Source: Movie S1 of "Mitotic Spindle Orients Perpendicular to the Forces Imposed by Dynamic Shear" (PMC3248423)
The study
The authors collect mitotic cells by shake-off, confine them between two parallel flat glass plates (gap about 10 µm, cells gently squeezed), and move one plate back and forth sinusoidally to impose shear. They follow cell shape, spindle angle and division. Within the plane of the plates, one axis is the strain direction; no force is imposed along the axis at right angles to it.

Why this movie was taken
It is an example of the basic experiment. Human hTERT-RPE1 epithelial cells, with no drug mentioned, are sheared at 30 mHz (one cycle about every 33 s). The caption gives neither the strain amplitude nor which image axis is the strain direction. Single panel, unlabelled cells, apparently phase contrast (the paper used a 10X objective); cell edges look bright and there is no fluorescent marker. Medium flows slowly through the chamber at 37°C. The movie covers 1 h 20 min in 80 frames, so about 1 min per frame; a clock is printed, starting at 00:00. No scale bar is visible in the frames seen.

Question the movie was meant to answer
How do the shape, spindle orientation and division of mitotic cells behave under oscillating shear?

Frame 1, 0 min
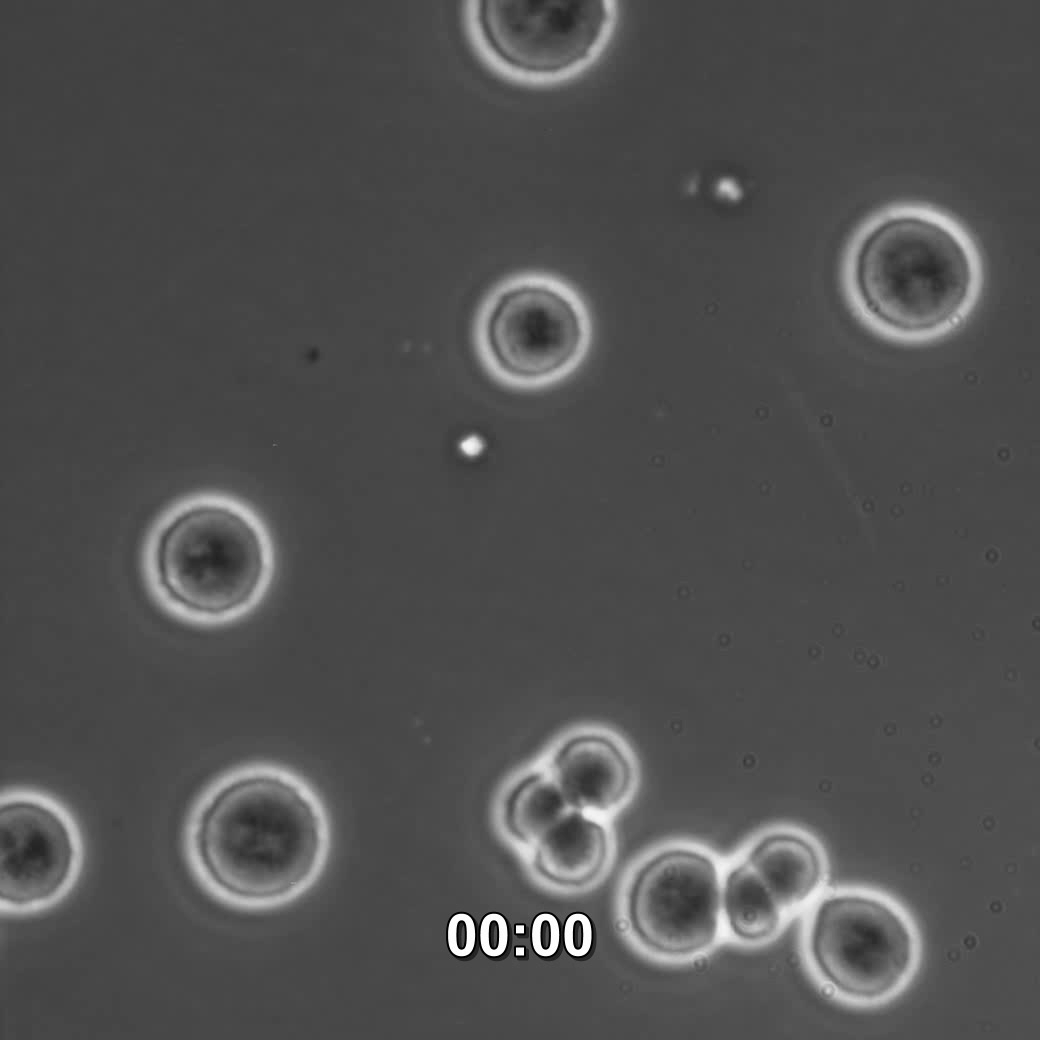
These are human RPE1 epithelial cells caught in mitosis, when an epithelial cell loosens its adhesions and rounds up. From other work, rounding relies on a contractile actomyosin cortex pulling inward against raised osmotic pressure. Inside, microtubules build a bipolar spindle, whose astral microtubules reach the cortex, where dynein-based pulling can turn it and so set the division axis. At anaphase the spindle directs a contractile ring to cleave the cell midway between the separated chromosomes. Here the plates squeeze each cell gently and shear it about once every 33 s, far faster than mitosis proceeds, which tests whether the cortex holds its shape and whether the spindle and cleavage respond to force direction.

At the start, the isolated cells are almost perfectly circular in the plane, so their cortical tension appears even and no lasting elongation is visible. Their dark, mottled centres probably mark chromosomes and spindle, but no plate is clear enough to give a spindle axis or mitotic stage. None of the isolated cells has a cleavage furrow. The smaller paired cells in the two clusters may be daughters that divided after or during shake-off, though adhering neighbours would look similar; their contacts flatten or indent one another, making them poorer readouts of shear alone.

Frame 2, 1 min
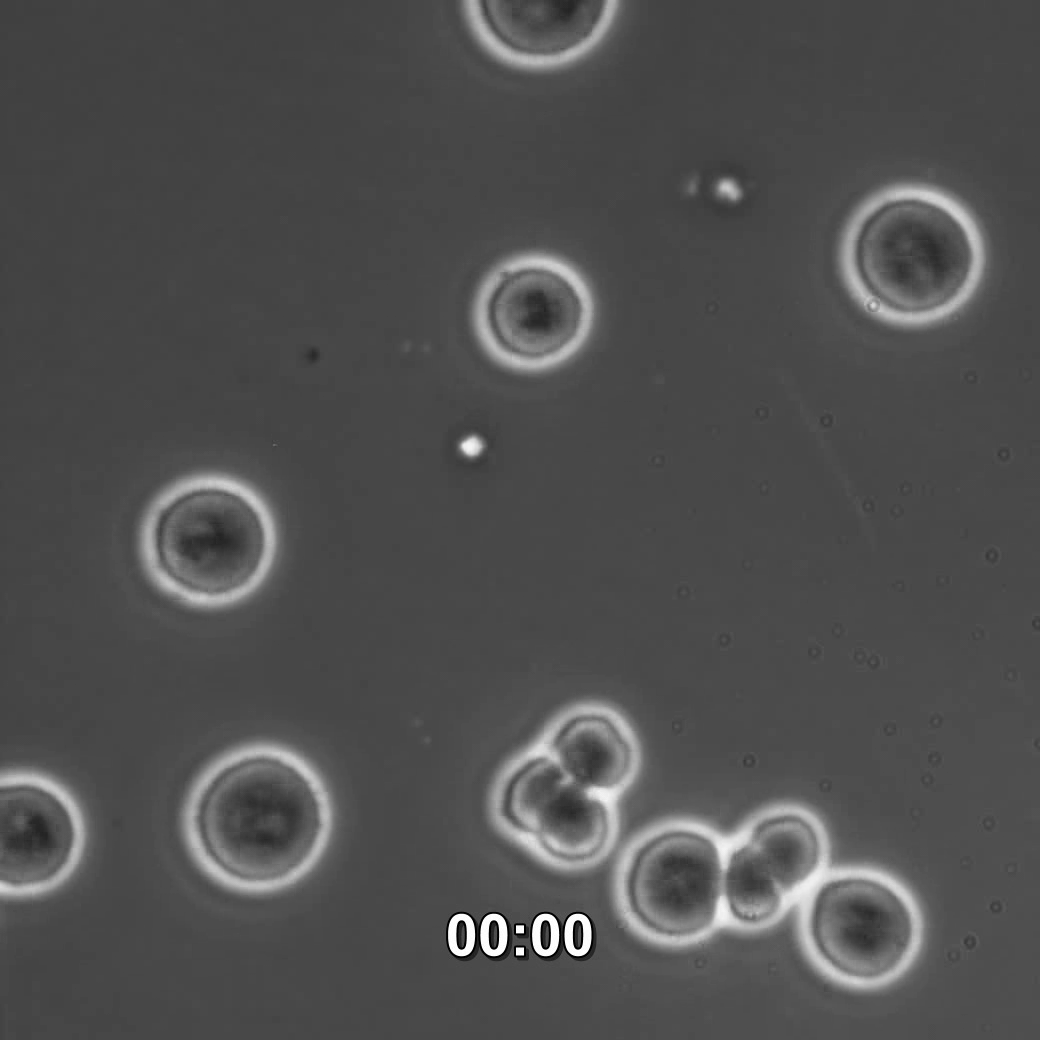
The cells are probably being carried by the moving plate while their cortices keep them round. Isolated cells and both clusters shift together by about a sixth of a cell diameter along the image's vertical axis, while specks probably fixed to the other plate or the optics stay put, so the whole view has not simply moved. Nearly two shear cycles pass between frames, so the shift compares two phases of the motion and is not a single stroke. This is the likely strain axis, although the slow medium flow could also move cells, and only a reversal would separate the two.

The isolated cells stay nearly circular, so they show no lasting stretch. Their dark centres look rearranged, with a broader dark band in some, perhaps because shear tilts or rolls the contents through focus; this is not evidence of spindle rotation. In the three-cell cluster, two neighbours overlap differently, as expected if touching cells at different heights shift relative to each other. No new cleavage furrow appears; only about a minute has passed, so mitosis has had little time to advance.

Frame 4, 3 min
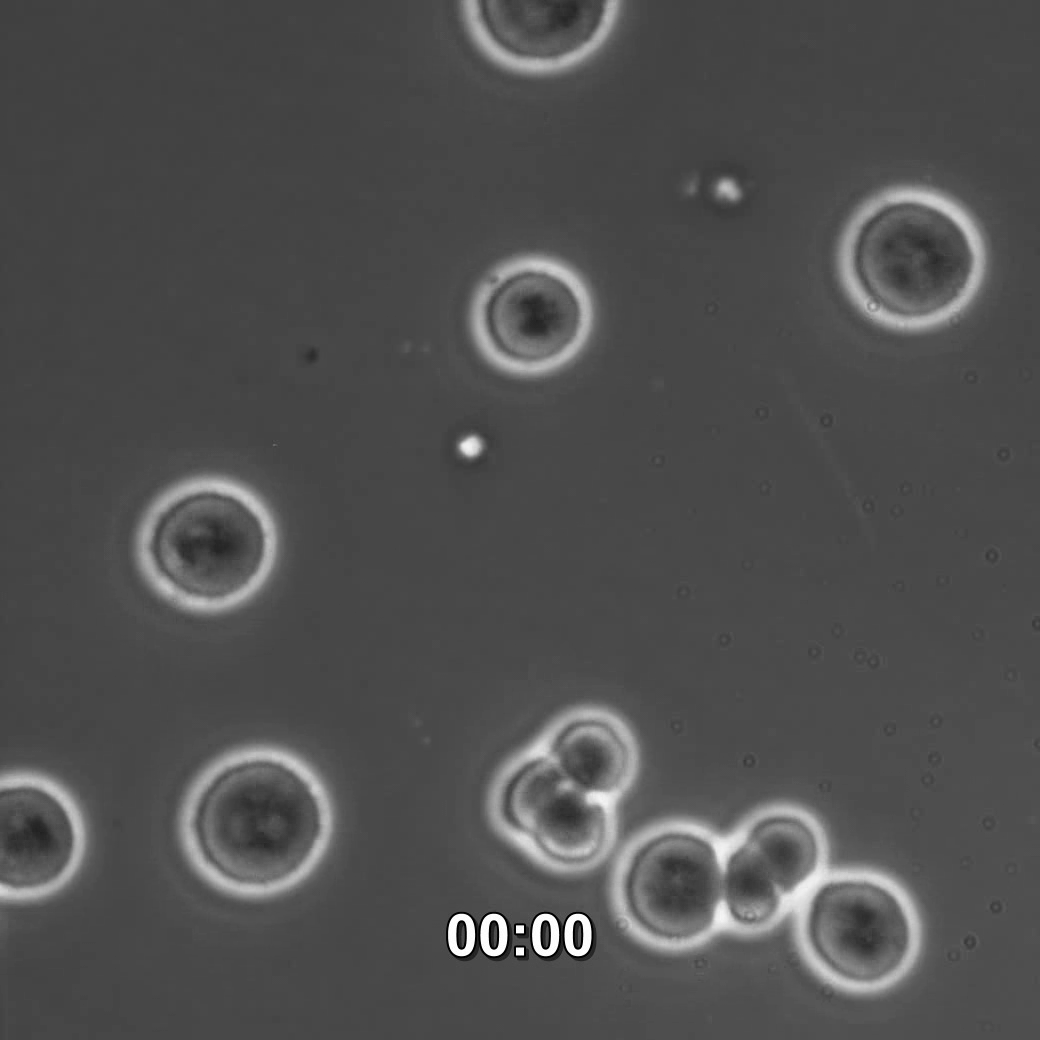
The cells are following the plate's oscillation while their cortices hold them round: all of them shift together by less than a tenth of a cell diameter along the vertical image axis, then come back slightly past where they started, while the fixed specks stay put. Steady medium flow alone would not reverse them, so this axis is very likely the strain direction. The frames are about a minute apart and each cycle lasts about 33 s, so these are snapshots from successive cycles; the return shows plate motion and does not by itself show elastic recovery of the cells.

In the three-cell cluster, the overlap between neighbours changes with the shift and is restored on the return. The dark contents of several cells also change in pattern and largely recover. Both fit passive tilting of cells and cytoplasm under shear, not spindle rotation. The isolated cells remain round, so their cortices show no lasting deformation from one phase to the next.

No cleavage furrow has appeared in these first 3 min.

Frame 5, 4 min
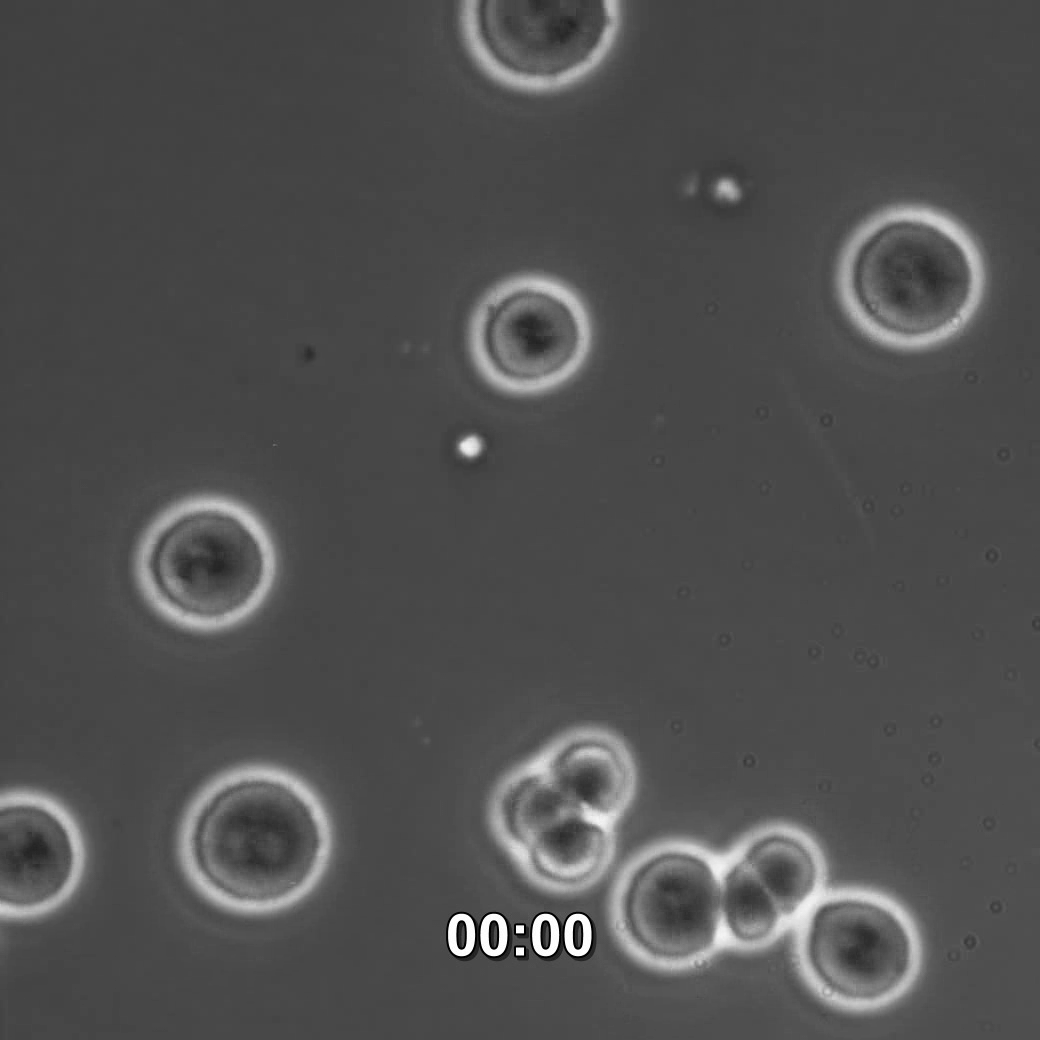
The cells are caught at another phase of the plate's cycle while their cortices hold them round. Isolated cells and clusters all lie about a seventh of a cell diameter further along the probable strain axis, while the fixed specks stay put. This shared displacement is imposed rather than driven by the cells.

Where cells touch, the change of phase alters how they overlap. In the three-cell cluster, the lower cell is more clearly separated from its upper neighbour, and in the other cluster the contact between the two small cells becomes a sharper, straighter line. Shear is probably tilting these stacked contacts relative to the light path, although slight sliding between neighbours would look similar. The contact is not a new furrow, since both cells were already distinct.

No isolated cell has begun to cleave by 4 min.

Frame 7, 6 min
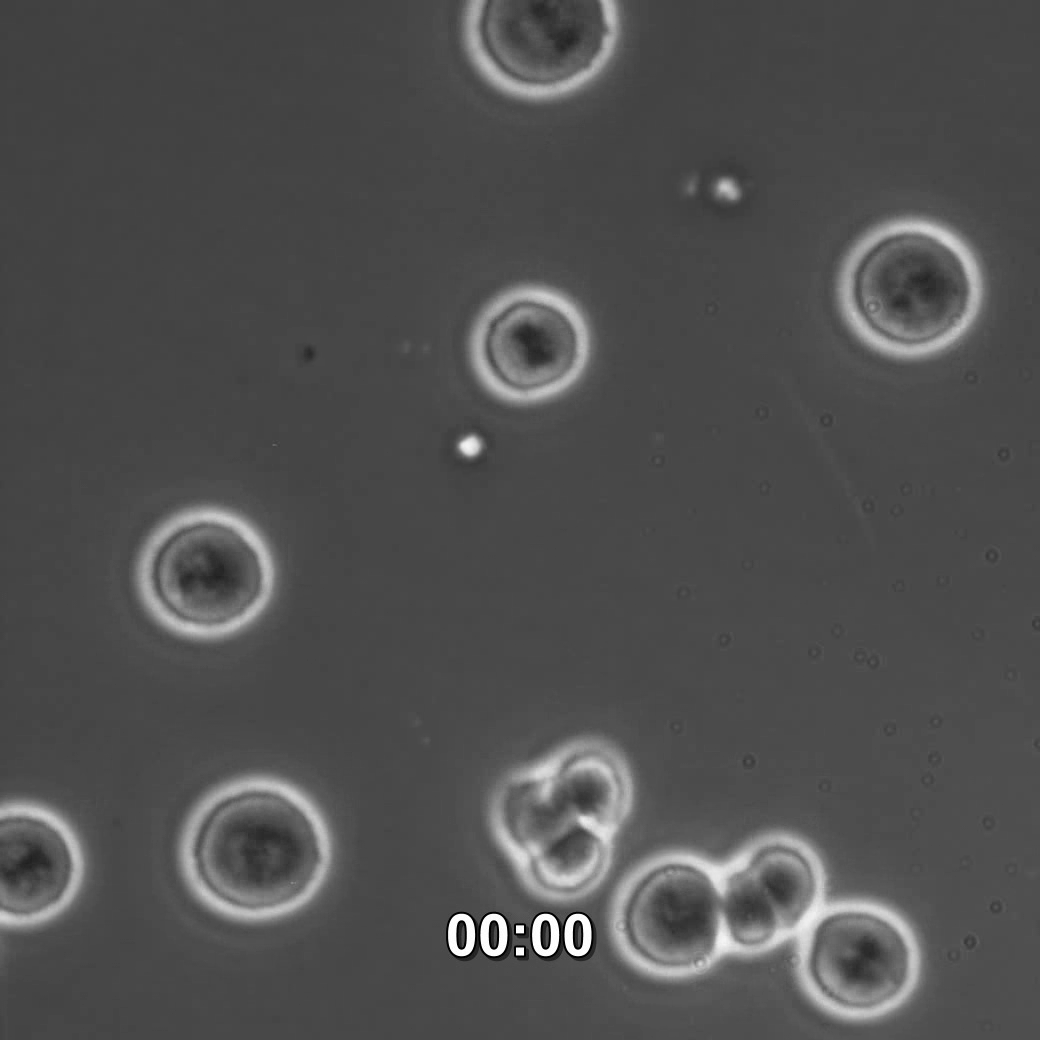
The cells are seen at further phases of the plate's cycle while their cortices keep them round. All cells move together by less than a tenth of a cell diameter along the probable strain axis, by less in the second interval. That slowing fits a sinusoidal motion sampled near a turning point and supports imposed motion rather than steady flow.

The touching cells show the shear best. Between the two small cells, the contact that had sharpened into a straight line becomes broader and less distinct, and in the three-cell cluster the left cell's border with its upper neighbour blurs as their overlap changes. That loss of the earlier sharpening supports reversible tilting of contacts through the light path over new division, although sliding between neighbours remains possible.

The isolated cells' dark centres change only slightly, and none shows a resolvable spindle axis or a furrow in these first 6 min.

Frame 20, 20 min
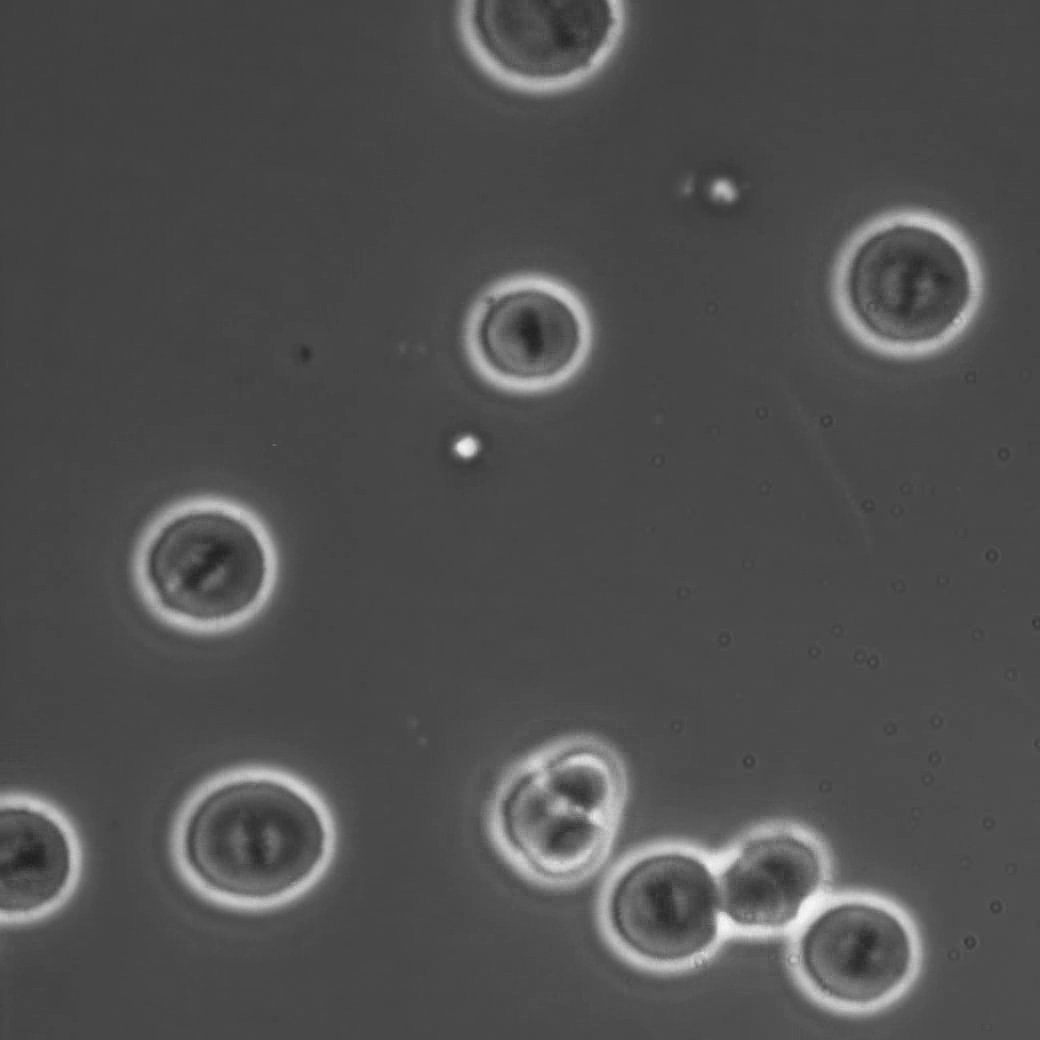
The mitotic cells now probably have chromosomes gathered into metaphase plates, where chromosomes held by opposing microtubules line up midway between the spindle poles. Compact dark bars or paired bands have replaced mottled centres in several isolated cells and persist at every shear phase. Most bars run roughly along the probable strain axis, so their inferred spindles lie across it. One isolated cell is catching up: its bar lies only about 20° from the across-strain line at 9 min, then turns to about 45° by 18-20. Snapshots at matching shear phases show the same turn, so its spindle is probably rotating in metaphase at about 2-3° per minute, perhaps pulled by cortical dynein. By contrast, the plate of the lower-right cell in the four-cell chain rocks by about 25° and returns with each sampled wave, as passive tilting would. No isolated cell has a furrow.

The cortices are no longer quite circular: the largest isolated cell has widened by about a tenth across the strain axis with little change along it, while others enlarge less or in both directions. Lasting shear could bias cortical tension, but tighter squeezing could add to the widening.

The two small cells in the chain share a smoother outline, stretch strongly at some phases and briefly bulge at the edge. They may be daughters re-adhering and spreading, so tilting alone now seems insufficient.

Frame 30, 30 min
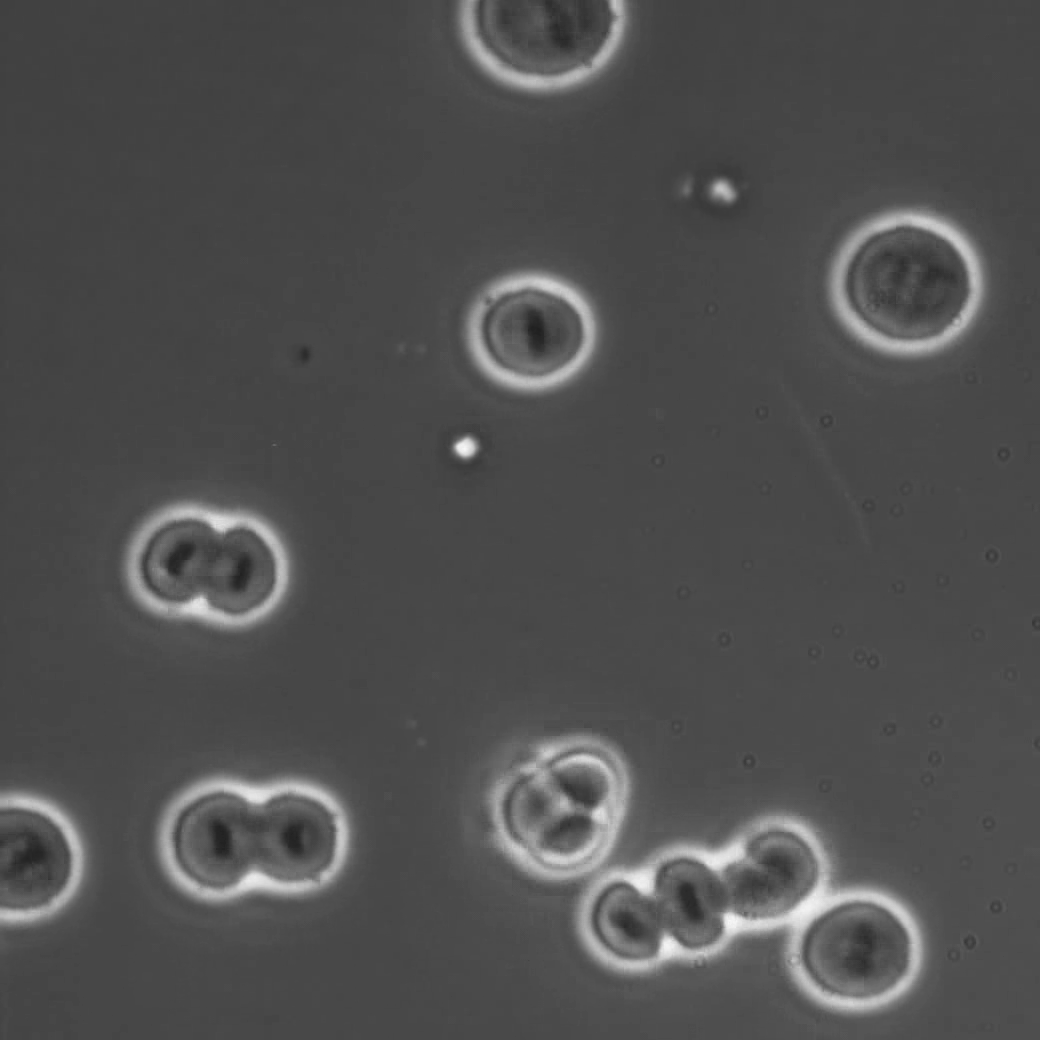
Three mitotic cells have passed through anaphase into cytokinesis, splitting within about 25° of a right angle to the probable strain axis: the largest isolated cell, the oblique-plate cell and the left cell of the four-cell chain, which is the most tilted. Their dark chromosome masses separate as the cells lengthen along the spindle, and furrows follow within minutes at the midzone. This order fits spindle signals activating RhoA and contractile actomyosin at the equator, as known from other work. The shear has not prevented chromosome separation or furrowing.

The oblique cell is informative: its plate keeps turning after 20 min, from about 45° to 57° from the across-strain line by 23 min, before its chromosomes part at about 26-27. The separated masses then lie within about 15° of the across-strain line. The spindle therefore probably rotated through metaphase and finished turning around anaphase; this steady turn is unlike the reversible rocking of a sheared plate. The cell itself had stayed almost round (aspect ratio below 1.1), so a long cell axis offered little guidance. The largest cell did widen along its eventual division axis beforehand, so shape may help there; without unsheared controls, shear's role remains unproven.

The small central cell also widens across the strain axis yet keeps its single plate, so widening is not simply anaphase elongation.

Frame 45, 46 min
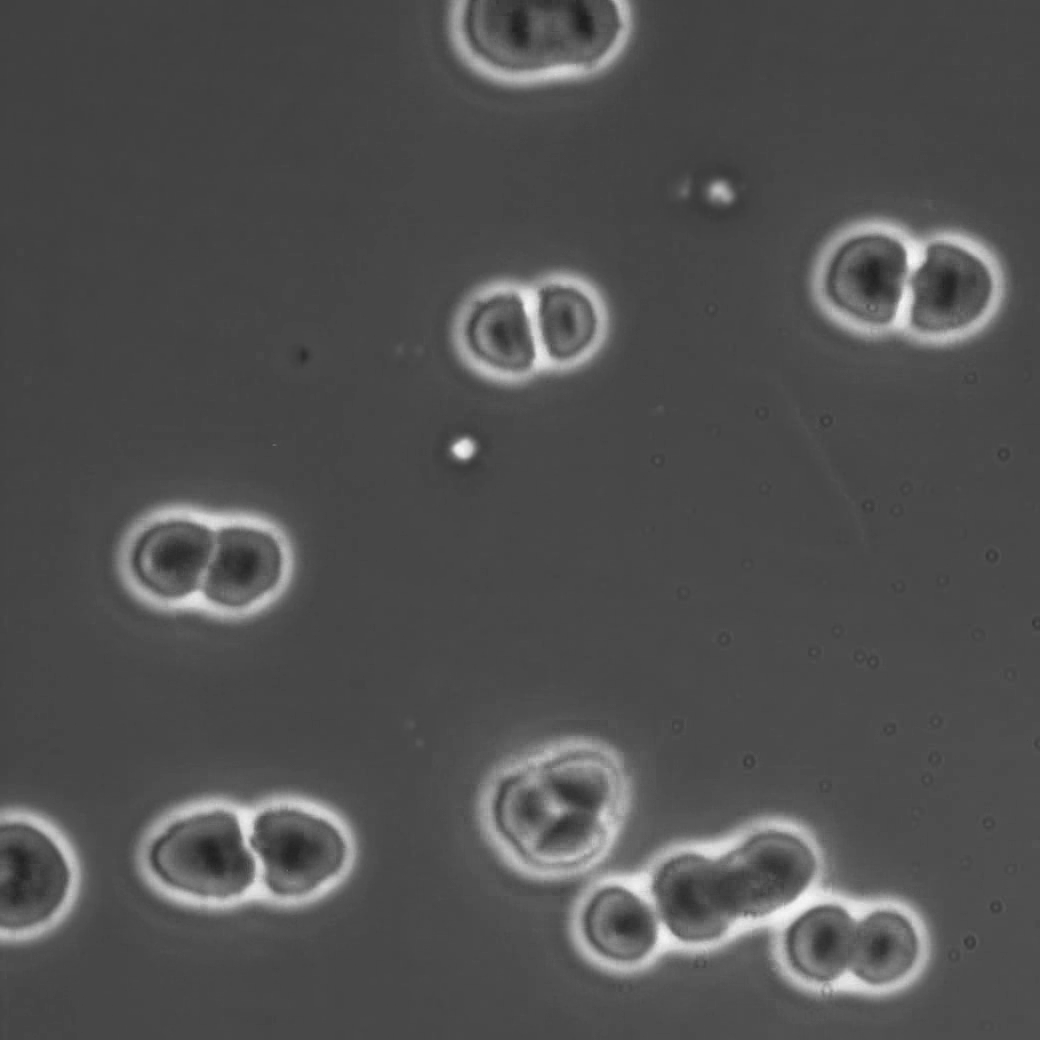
More mitotic cells have divided, again nearly at right angles to the probable strain axis. The small central cell, the upper-right isolated cell and the lower-right cell of the four-cell chain are now daughter pairs, with chromosome masses separated within about 12° of the across-strain line. The cell at the top edge has two separated chromosome masses lying across that axis and only a slight indentation. The chain cell shows two masses at 41 min and a clear furrow by 44-45, so cytokinesis follows anaphase promptly under shear. The central cell's division along its previously widened axis strengthens the link between shape and spindle orientation. So many similar axes are unlikely if spindles point randomly; shear may bias the cortex that anchors astral microtubules, but unsheared cells are still needed.

The earlier daughters are completing division: the lower-left pair blebs at its outer edge at about 34 min and elongates by about a tenth, probably as ring constriction raises pressure against its polar cortex; in other dividing cells this drives late blebbing (PMC8654997). Its chromosomes look more diffuse, consistent with decondensation. The formerly oblique cell's daughters now press together, narrowing their cleft, probably readhering rather than undoing cytokinesis. In the chain, the left cell's inner daughter begins to share an outline with the two small cells.

